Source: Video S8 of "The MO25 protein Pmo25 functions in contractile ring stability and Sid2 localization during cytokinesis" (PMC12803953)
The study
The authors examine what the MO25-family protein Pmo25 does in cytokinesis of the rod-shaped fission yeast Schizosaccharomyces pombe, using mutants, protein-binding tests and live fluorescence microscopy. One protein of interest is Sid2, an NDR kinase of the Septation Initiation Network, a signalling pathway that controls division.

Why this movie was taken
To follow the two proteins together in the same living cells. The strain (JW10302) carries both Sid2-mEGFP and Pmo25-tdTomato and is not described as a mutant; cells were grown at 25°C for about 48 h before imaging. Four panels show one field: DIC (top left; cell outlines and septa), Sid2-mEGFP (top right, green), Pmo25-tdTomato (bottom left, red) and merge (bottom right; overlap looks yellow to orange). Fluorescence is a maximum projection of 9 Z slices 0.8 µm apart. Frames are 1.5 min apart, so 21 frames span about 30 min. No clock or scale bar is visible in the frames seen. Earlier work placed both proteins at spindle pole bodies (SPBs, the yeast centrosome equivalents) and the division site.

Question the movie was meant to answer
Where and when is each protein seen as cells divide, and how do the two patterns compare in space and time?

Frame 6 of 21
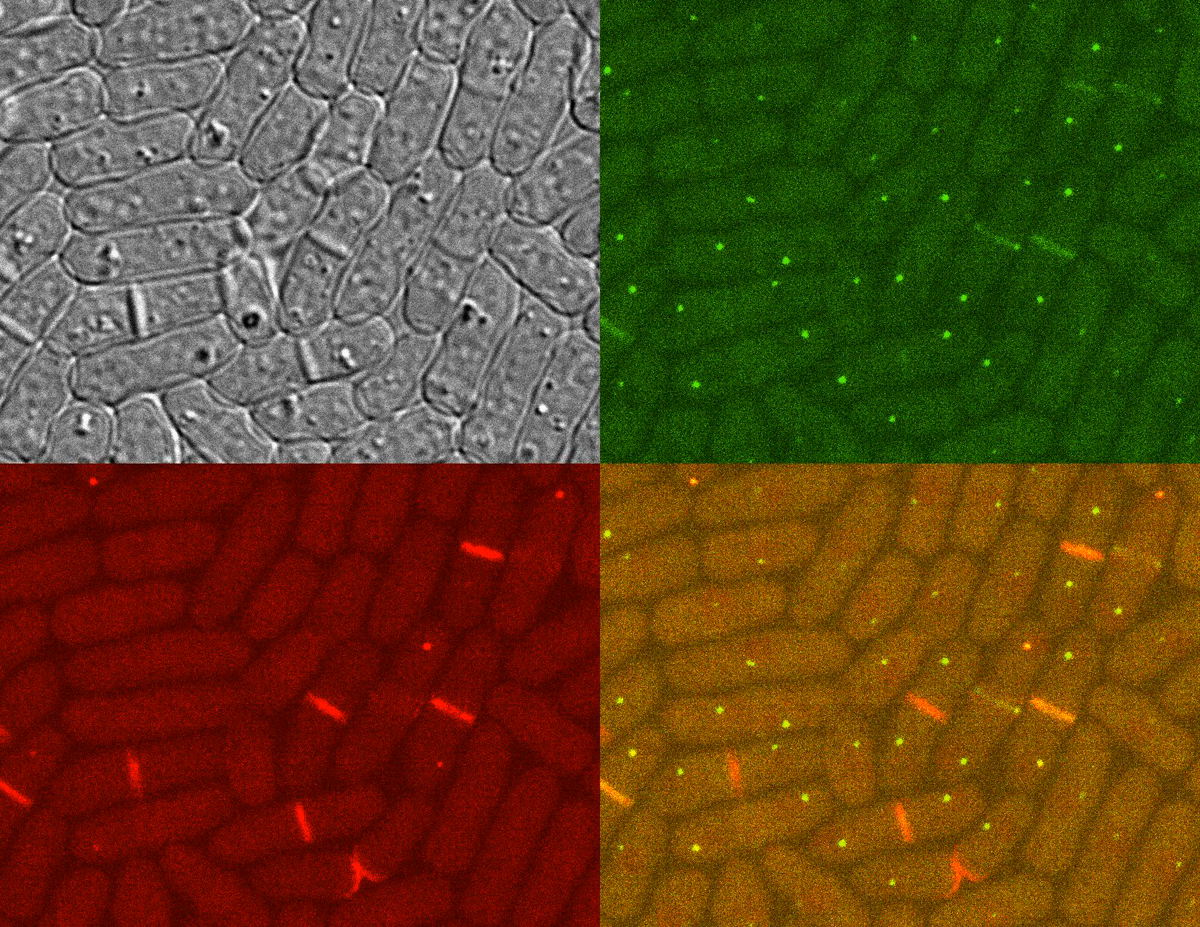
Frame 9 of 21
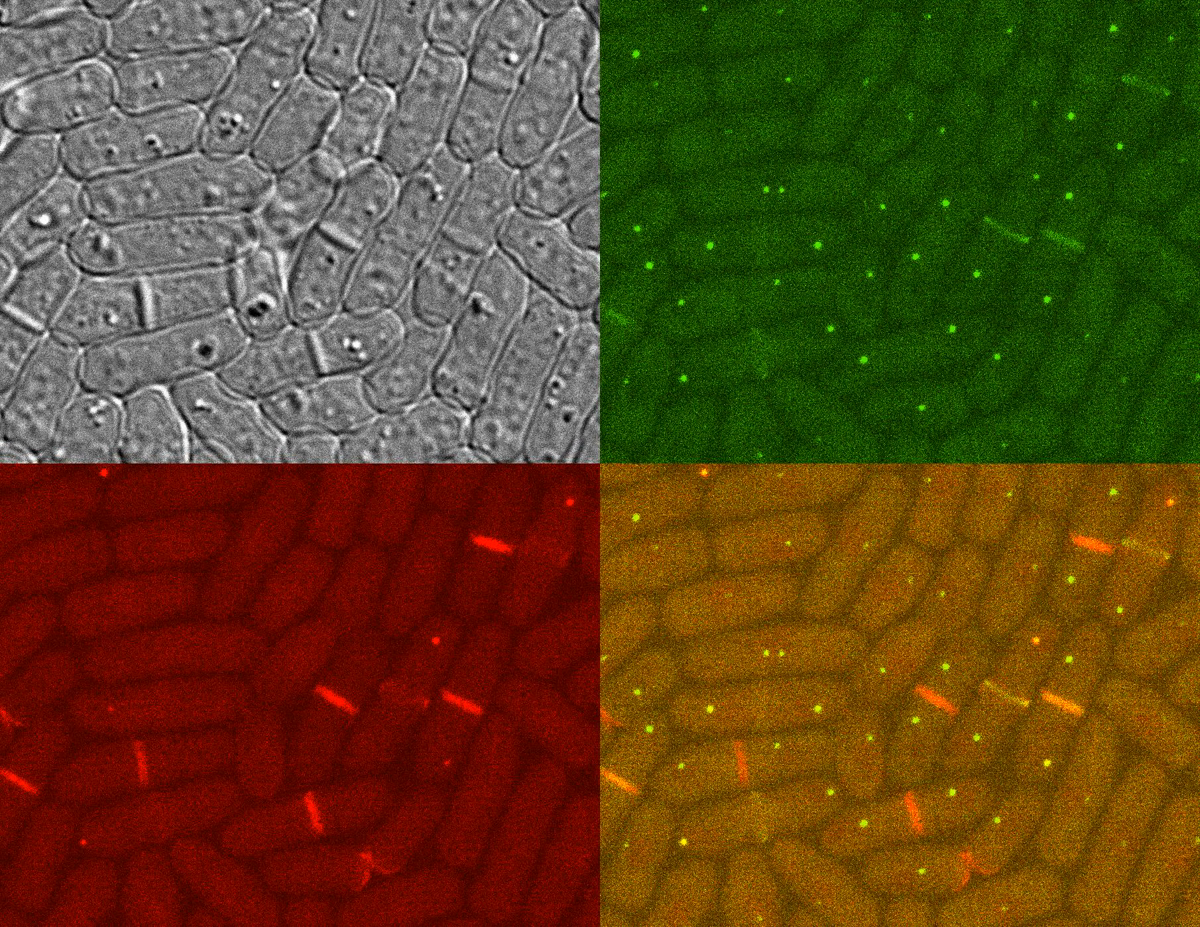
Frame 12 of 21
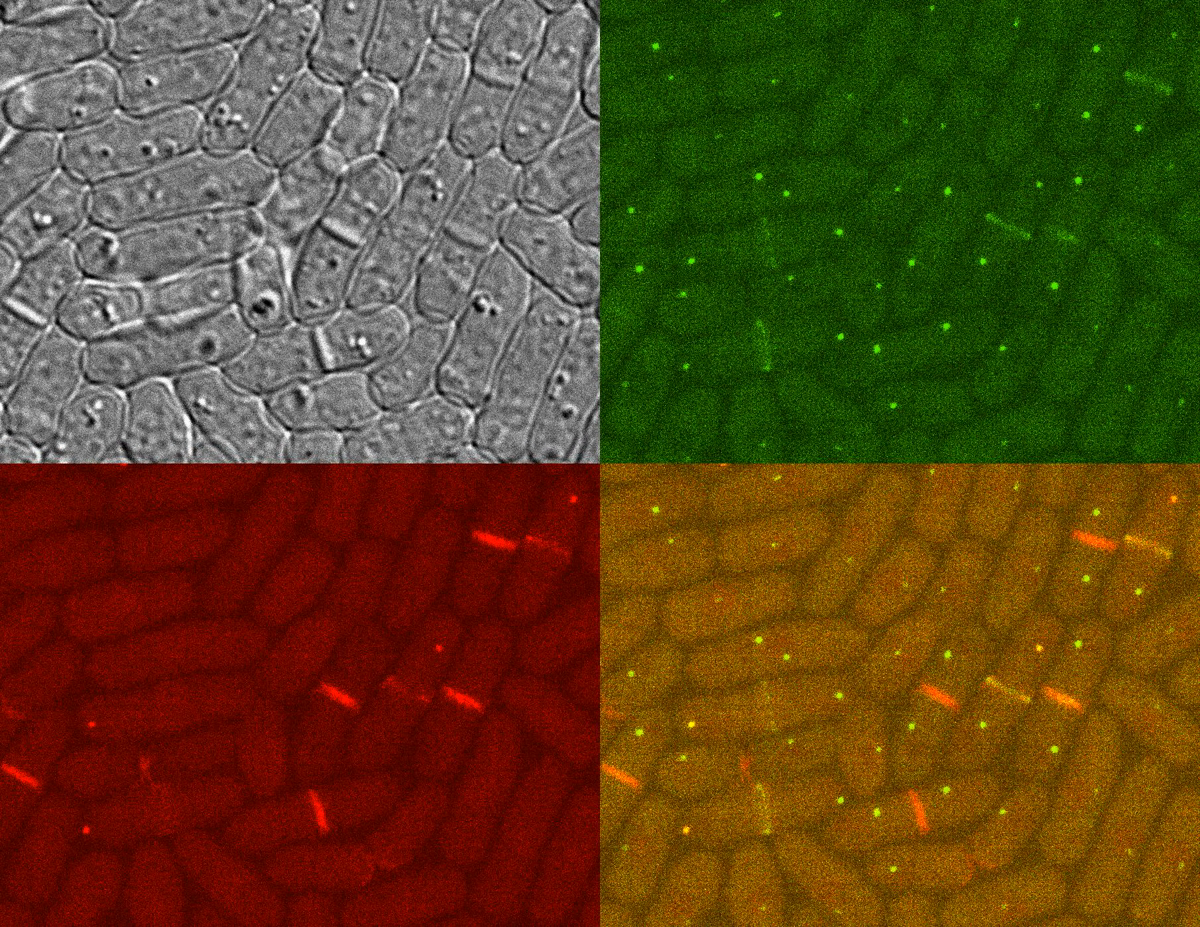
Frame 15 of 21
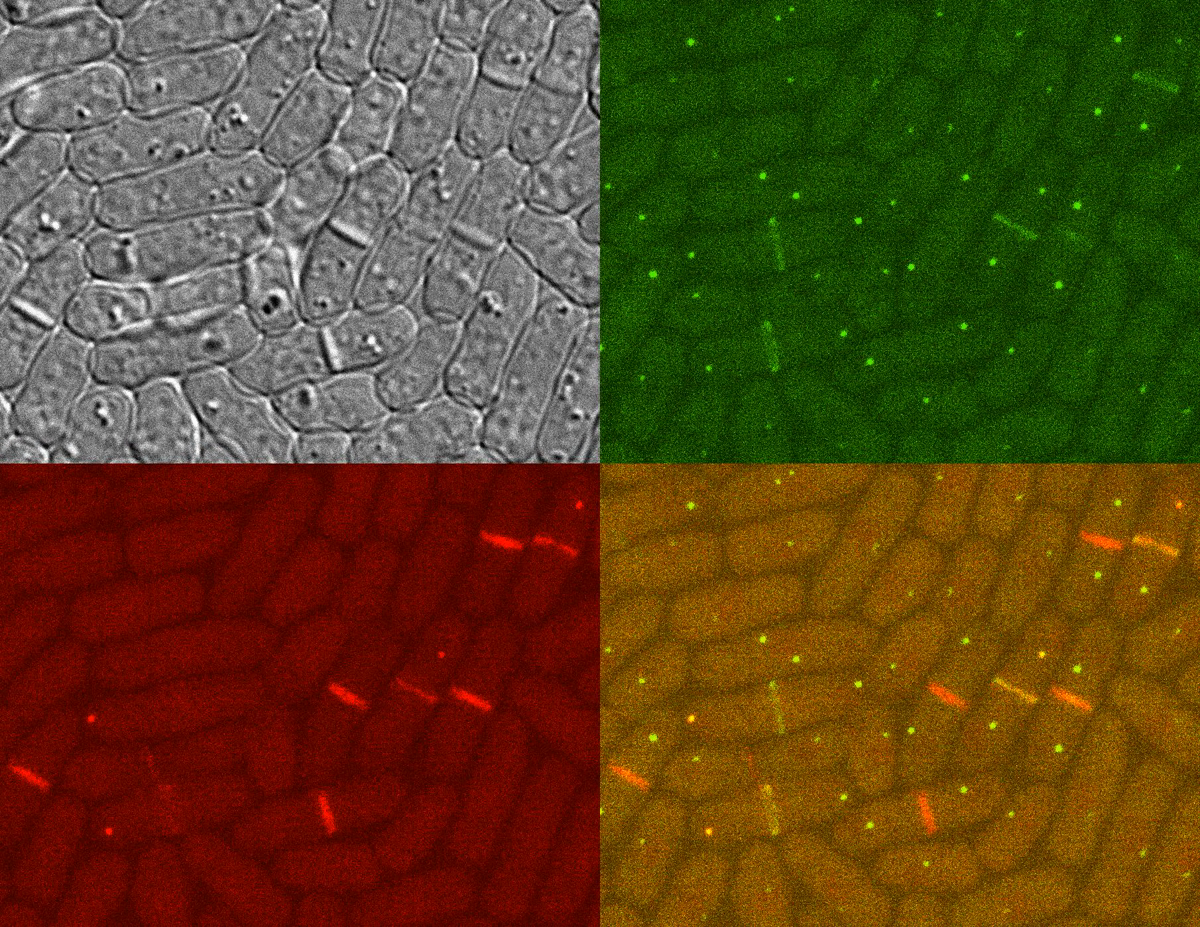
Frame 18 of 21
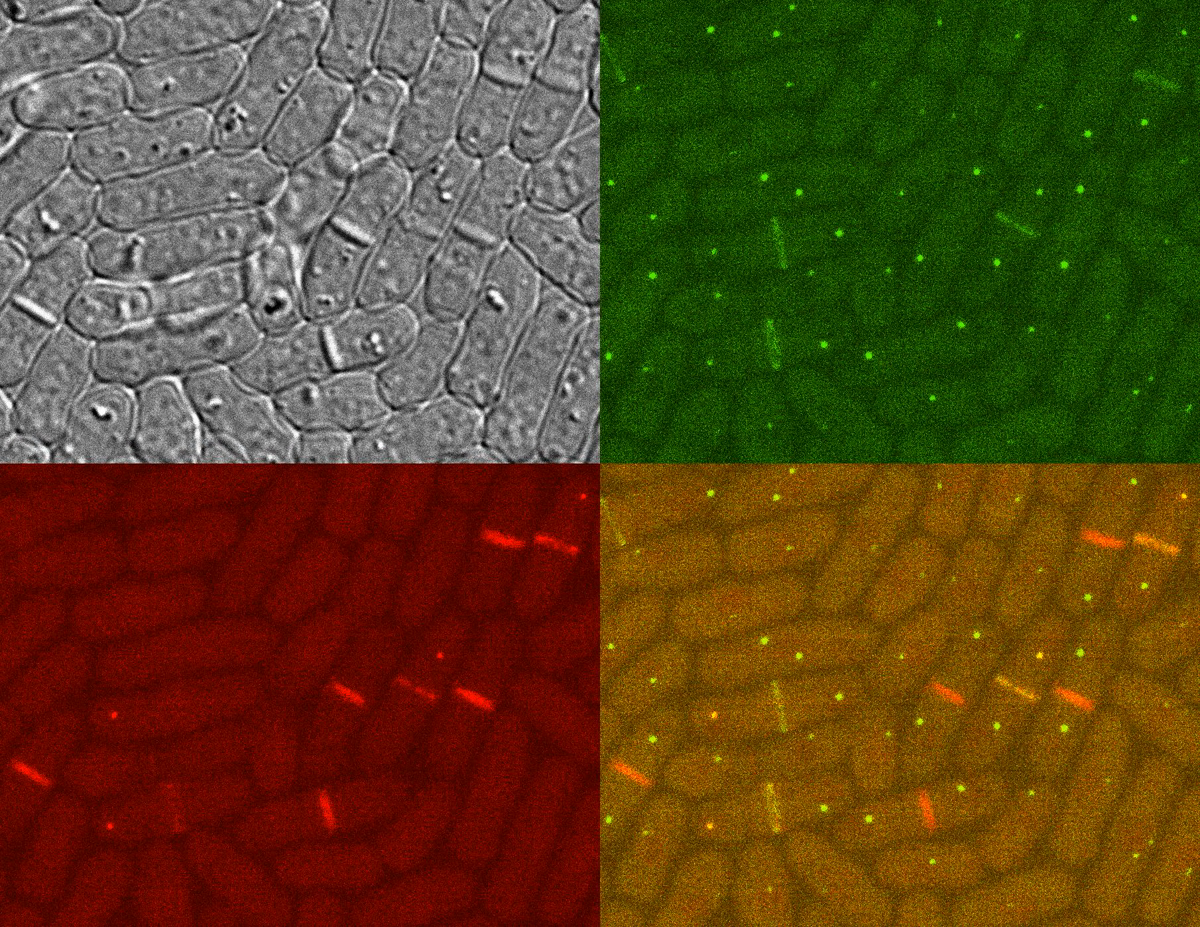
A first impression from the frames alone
Pmo25 has a long phase at the division site without detectable Sid2. Seen: Sid2 fades from the central septum by about frame 5, yet a Pmo25 band spans the cell to frame 21 without separation, so this phase lasts at least about 24 min. The neighbouring older septum behaves similarly. Inference: once septation is under way, Pmo25 may be held by something other than local Sid2, perhaps to support a late partner kinase in septum maturation or separation. A low level of Sid2 could remain below detection.

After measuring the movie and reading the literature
Pmo25 outlasts Sid2 at the yeast division septum
In dividing fission yeast the kinase Sid2 fades from the finished cross-wall while the protein Pmo25 stays for at least another 12-20 minutes, and until the daughters part in the two cells seen to separate, as the source paper already states.

Two tests that the interpretation needs, removing Sid2 late and watching Orb6 or Nak1 at the septum, cannot be done with these movies, so only the order of events is established here.

Fission yeast divide by building a septum across the cell and then digesting it so that the daughters part. Sid2, the last kinase of the Septation Initiation Network, and Pmo25, an MO25 protein, both gather at the septum. The first reader saw Pmo25 remain after Sid2 had gone. The pixels agree.

I followed seven Pmo25 bands and measured Sid2 at the same places. In 5 of 5 septa that began with Sid2, Sid2 fell before Pmo25; by a strict threshold 4 of 5 had a clean Pmo25-only period, and the fifth was still losing Sid2 near the end. The other two had Pmo25 without detectable Sid2 from the first frame. These were the only two cells to separate, at frames 5 and 10, and both kept a Pmo25 band up to the frame before. For the two named septa the Pmo25-only period is at least 12 min (central) and 19.5 min (older). The reader's 24 min is by eye; weak Sid2 lingers in the central septum to frames 10-12.

Sid2 spots at the spindle poles stayed bright and other septa showed Sid2 in the same late frames, so bleaching and focus are excluded. Added artificial bands of 12 levels were found in every late frame, but 5-level bands mostly were not.

Some measurements cut against a clean reading. Mature septa are darker than their surroundings in green, which could hide residual Sid2 of perhaps a quarter of the central septum's starting signal. Pmo25 also declines by about a quarter during the Sid2-poor phase after correction for bleaching. So Pmo25 is not proportional to visible Sid2, but complete independence is not shown.

What anchors Pmo25 and what it does then are untested. Known crosstalk, with SIN inhibiting the MOR pathway that Pmo25 activates, makes a late kinase role conceivable. The paper instead favours Ync13 and glucanase Eng1 delivery, and finds normal Pmo25 without Ync13.

The finding is already in the source paper, which says that Sid2 fades after septum closure while Pmo25 stays until separation, and shows it in Figure 5A and Figure S4B. The preprint says the same. Only a minimum duration in two septa is added, so it scores low.

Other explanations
(1) Residual Sid2 below detection still holds Pmo25. For: weak Sid2 in S2 to frames 10-12; negative septum baseline could mask 5-10 levels. Against: Pmo25 falls only about a quarter while Sid2 falls by at least about three quarters. About 0.3.
(2) Green bleaching or focus loss. Against: stable SPBs and Sid2-positive septa in the same frames. About 0.02.
(3) tdTomato stability or tag artefact. Against: the paper says the patterns were confirmed with Pmo25-mScarlet-I; not measured by me. About 0.05.
(4) Ync13 anchors Pmo25. Against: normal Pmo25 level in ync13 deletion, as the paper reports. About 0.05.
(5) Late Pmo25 serves Eng1 delivery rather than a kinase. For: lower Eng1 peak in pmo25-21. Not tested for timing relative to Sid2; not exclusive of a kinase role. About 0.5.

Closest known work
PMC12803953 (opened), the source paper, is nearest: same order of loss, in words and in Figures 5A and S4B. What is left is only a minimum duration (12-20 min in two septa).
PMC12132425 (opened): its preprint, same sentences.
PMC3224761 (opened): review of SIN-MOR crosstalk; SIN inhibits MOR, Pmo25 is needed for Nak1 and Orb6 activity. No Sid2/Pmo25 septum timing in the passages read.
PMC10914512 (opened): Orb6 activity is low in mitosis and depends on Pmo25 and Nak1; no septum timing in the passages read.
PMC1201359 (Kanai 2005; could not be opened): its title, as cited in a check, places MO25 at SPB and septum.

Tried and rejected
Bleaching, misregistration, focus loss and repeated frames: checked and rejected. Synthetic-band injection, missing from my first draft, is now run; it shows that bands under about 8 levels are often missed in single frames. My first draft called corrected Pmo25 "flat" and put residual Sid2 under 10%; both were too strong and are narrowed. The 36°C Sid2 movie ends too early to serve as a repeat.

